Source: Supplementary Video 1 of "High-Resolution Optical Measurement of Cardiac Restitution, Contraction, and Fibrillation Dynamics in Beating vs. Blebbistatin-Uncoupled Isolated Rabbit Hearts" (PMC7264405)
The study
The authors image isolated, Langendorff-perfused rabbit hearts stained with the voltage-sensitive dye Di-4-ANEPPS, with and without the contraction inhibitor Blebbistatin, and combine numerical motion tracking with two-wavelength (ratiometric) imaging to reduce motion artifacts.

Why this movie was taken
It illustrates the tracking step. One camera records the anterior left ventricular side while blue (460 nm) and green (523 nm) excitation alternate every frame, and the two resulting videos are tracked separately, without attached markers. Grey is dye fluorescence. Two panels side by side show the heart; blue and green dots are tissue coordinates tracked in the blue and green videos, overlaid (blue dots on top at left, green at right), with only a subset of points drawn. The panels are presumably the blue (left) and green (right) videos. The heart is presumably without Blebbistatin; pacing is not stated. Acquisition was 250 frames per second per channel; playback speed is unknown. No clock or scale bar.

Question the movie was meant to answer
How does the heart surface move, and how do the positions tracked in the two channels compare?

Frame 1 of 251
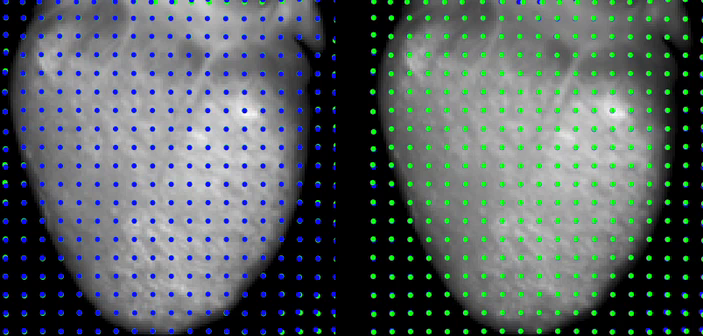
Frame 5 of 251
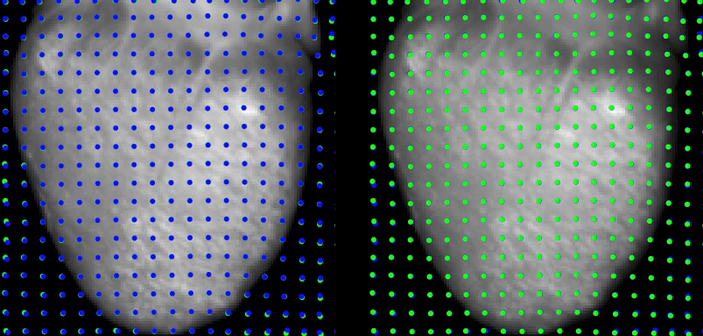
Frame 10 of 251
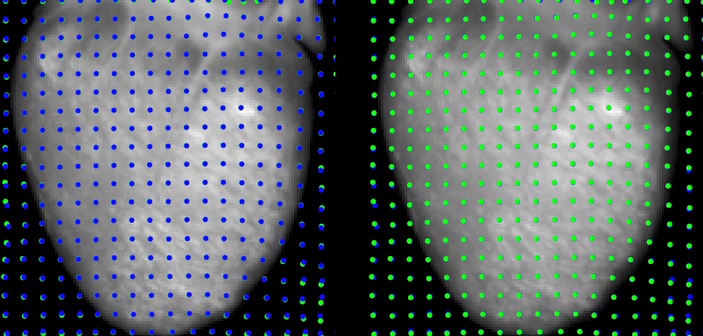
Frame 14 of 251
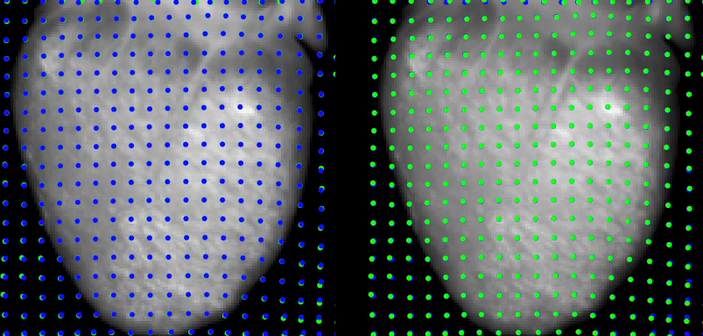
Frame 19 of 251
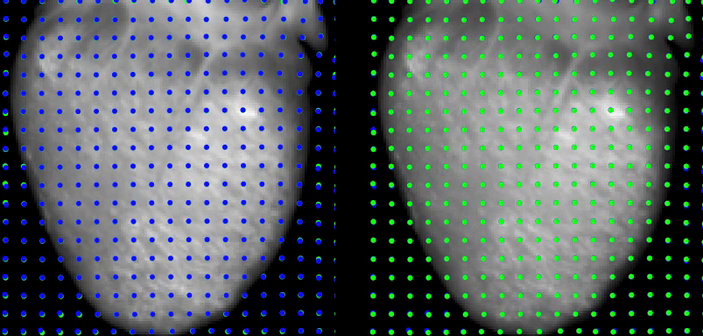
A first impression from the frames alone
A steady one-beat voltage rhythm carries a three-beat and six-beat mechanical pattern. Seen: the voltage upstroke recurs every 18.2 frames with constant size. Basal sideways motion repeats better after about 54 frames, and the whole image repeats best after about 109. The kymograph shows the strongest displaced state near frames 54, 108, 163 and 217, and near-reference shapes appear at frames 1, 56 and 165. These spacings are close to three and six ventricular beats. The slower components near 27 and 36 frames are close to 109/4 and 109/3, so the periods look commensurate rather than random. Inference: a second oscillator is locked to, or happens to sit at a simple ratio with, the ventricle. A candidate is grouped 3:2 ventriculo-atrial conduction, in which two atrial beats accompany three ventricular beats. An independent perfusion pump or a freely swinging heart would not be expected to hold a whole-number ratio, although 251 frames contain only about four three-beat groups, so the locking is not proven.

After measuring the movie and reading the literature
Slow heart motion patterns hide two separate rhythms
In one rapidly beating rabbit heart the ventricle fires at a fixed rate but its motion repeats only every six beats, because an every-other-beat pattern that is also seen in the atrial region mixes with a separate sway that is probably from the apparatus and fits about two cycles into three beats, perhaps only by chance.

Missing tests come first: there is no atrial electrogram, no pump record and no second paced movie, so the causes below are inferred from one heart.

The first reader saw correctly that a regular ventricular voltage rhythm carries a longer mechanical pattern. The voltage ratio repeats every 18.17 frames, with similar upstroke size in 13 of 13 beats. Motion repeats best after 109 frames, six beats, and well after about 55. Both tracked channels and the raw images agree. Frames 1-50 repeat poorly, and the movie holds barely two six-beat groups. Action potential duration may alternate weakly.

The pattern is not one oscillator. It is an every-other-beat rhythm plus a rhythm of 27 frames, about two cycles per three beats.

The every-other-beat rhythm is present in the atrial region. After motion removal, the green/blue ratio there falls after alternate ventricular beats in 11 of 11 beats from frame 55, without overlap, in 3 of 4 patches; 1 of 21 ventricular patches passes the same test. The fall precedes the blue motion signal and survives regression on displacement and blue intensity. Atria at half rate is the likely reading, and 2:1 backward conduction the likely cause, but direction is not shown. Ventricular area strain alternates in the last 10 beats and not the first three. Atrial contraction could do this, and so could ventricular mechanical alternans.

The 27-frame rhythm is mainly vertical bobbing and rotation with little strain. If each frame is 8 ms, as the pacing steps and action potential duration in Figs 5 and 6 suggest, it is about 4.6 Hz. By eye, Fig 8 has an unlabelled motion peak at 4.65 Hz at both 6.25 and 8 Hz pacing, and a peak at 2.87 Hz pacing that fits the difference frequency; two other panels show no evident such peak. A fixed frequency favours a pump or rig drive and a chance 3:2 relation. Against this, the vertical ratio in the movie, 0.666 +/- 0.003, equals 2/3, and regression left some 27-frame signal in one atrial patch. Locking is therefore disfavoured, not excluded.

The paper assigns its half-rate peak near 8 Hz to calcium alternans or resonance and does not discuss atria or the 4.65 Hz peak. The useful outcome is a caution: half-rate motion may be partly atrial. An atrial electrogram and a brief pump stop would settle it. Video 2 is stabilised fibrillation and does not test this.

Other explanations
(a) Grouped 3:2 ventriculo-atrial conduction (first reader). For: base-dominant sideways motion; ratio equal to 2/3 in vertical motion; an appendage-tip edge patch has a 27-frame ratio line, though motion leaks there. Against: 11 of 11 later beats show 2:1 atrial alternation in 3 of 4 patches; Fig 8 frequency appears unchanged at two other rates. About 8%.
(b) Ventricular mechanical, calcium or weak APD alternans, as the paper suggests for its half-rate peak near 8 Hz. For: strain alternates in the last 10 beats, APD50 longer-shorter in 3 of the last 4 pairs. Against as sole cause: the atrial ratio itself alternates. About 35% as main source of two-beat ventricular motion; coexistence likely enough to leave open.
(c) Free swinging or resonance. The paper reports 3-4 Hz resonance. Against: sustained motion off the pacing harmonics needs a driver. About 20% for the 27-frame line.
(d) Independent 4.6 Hz atrial pacemaker. Against: atrial region shows half rate. About 5%.
(e) Tracking or display artefact. Against: raw images and two separately tracked channels agree; no repeated frames. Below 3%.
(f) Two-beat atrial ratio is residual motion or lighting. For: blue intensity there also alternates (0.0118). Against: ratio falls before the blue change and survives regression. About 15%.

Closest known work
Nearest: PMC7264405 (opened, source). Same preparation; Fig 8 plots half-rate and 4.65 Hz motion at other rates. Left as new: an atrial ratio signal at half rate in 11 of 11 later beats of this movie, and the reading that 4.65 Hz does not change with pacing.
PMC6224482 (opened by keyword): same group and rig; matched passages do not discuss pump or atrial motion in paced ventricles.
PMC10952556 (opened by keyword): review of contracting-heart mapping; no match for pump, pulsatile, atrial contraction or ventriculoatrial.
PMC13370694 (opened by keyword): tracking with ratiometry; matches only in references.
PMC7252768 (opened by keyword, no ratio passage; abstract read): retrograde conduction in ventricularly paced patients, same general phenomenon, not optical.
PMC13544948 (abstract snippet only): 2:1 and 3:2 ventriculo-atrial ratios in human tachycardia.
PMC4070392 (abstract snippet only): rate-dependent AV-node delay in rabbit hearts, forward direction.

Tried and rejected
Looped or duplicate frames: none. One slow oscillator: spectrum needs two lines. First tissue mask kept 4-6 points and was replaced by 243 and 257. Whole-movie fits gave off-half ratios (0.488, 1.491); frames 63-251 gave 0.503 and 1.498. Automatic detection of single atrial falls was noisy, so fixed windows around each upstroke were tested with ventricular control patches; the windows were chosen after seeing the aligned traces, so that test is not blind. Short-window phases could not decide strict locking. Literature searches for pump pulsation and rabbit 2:1 retrograde conduction gave no direct match.

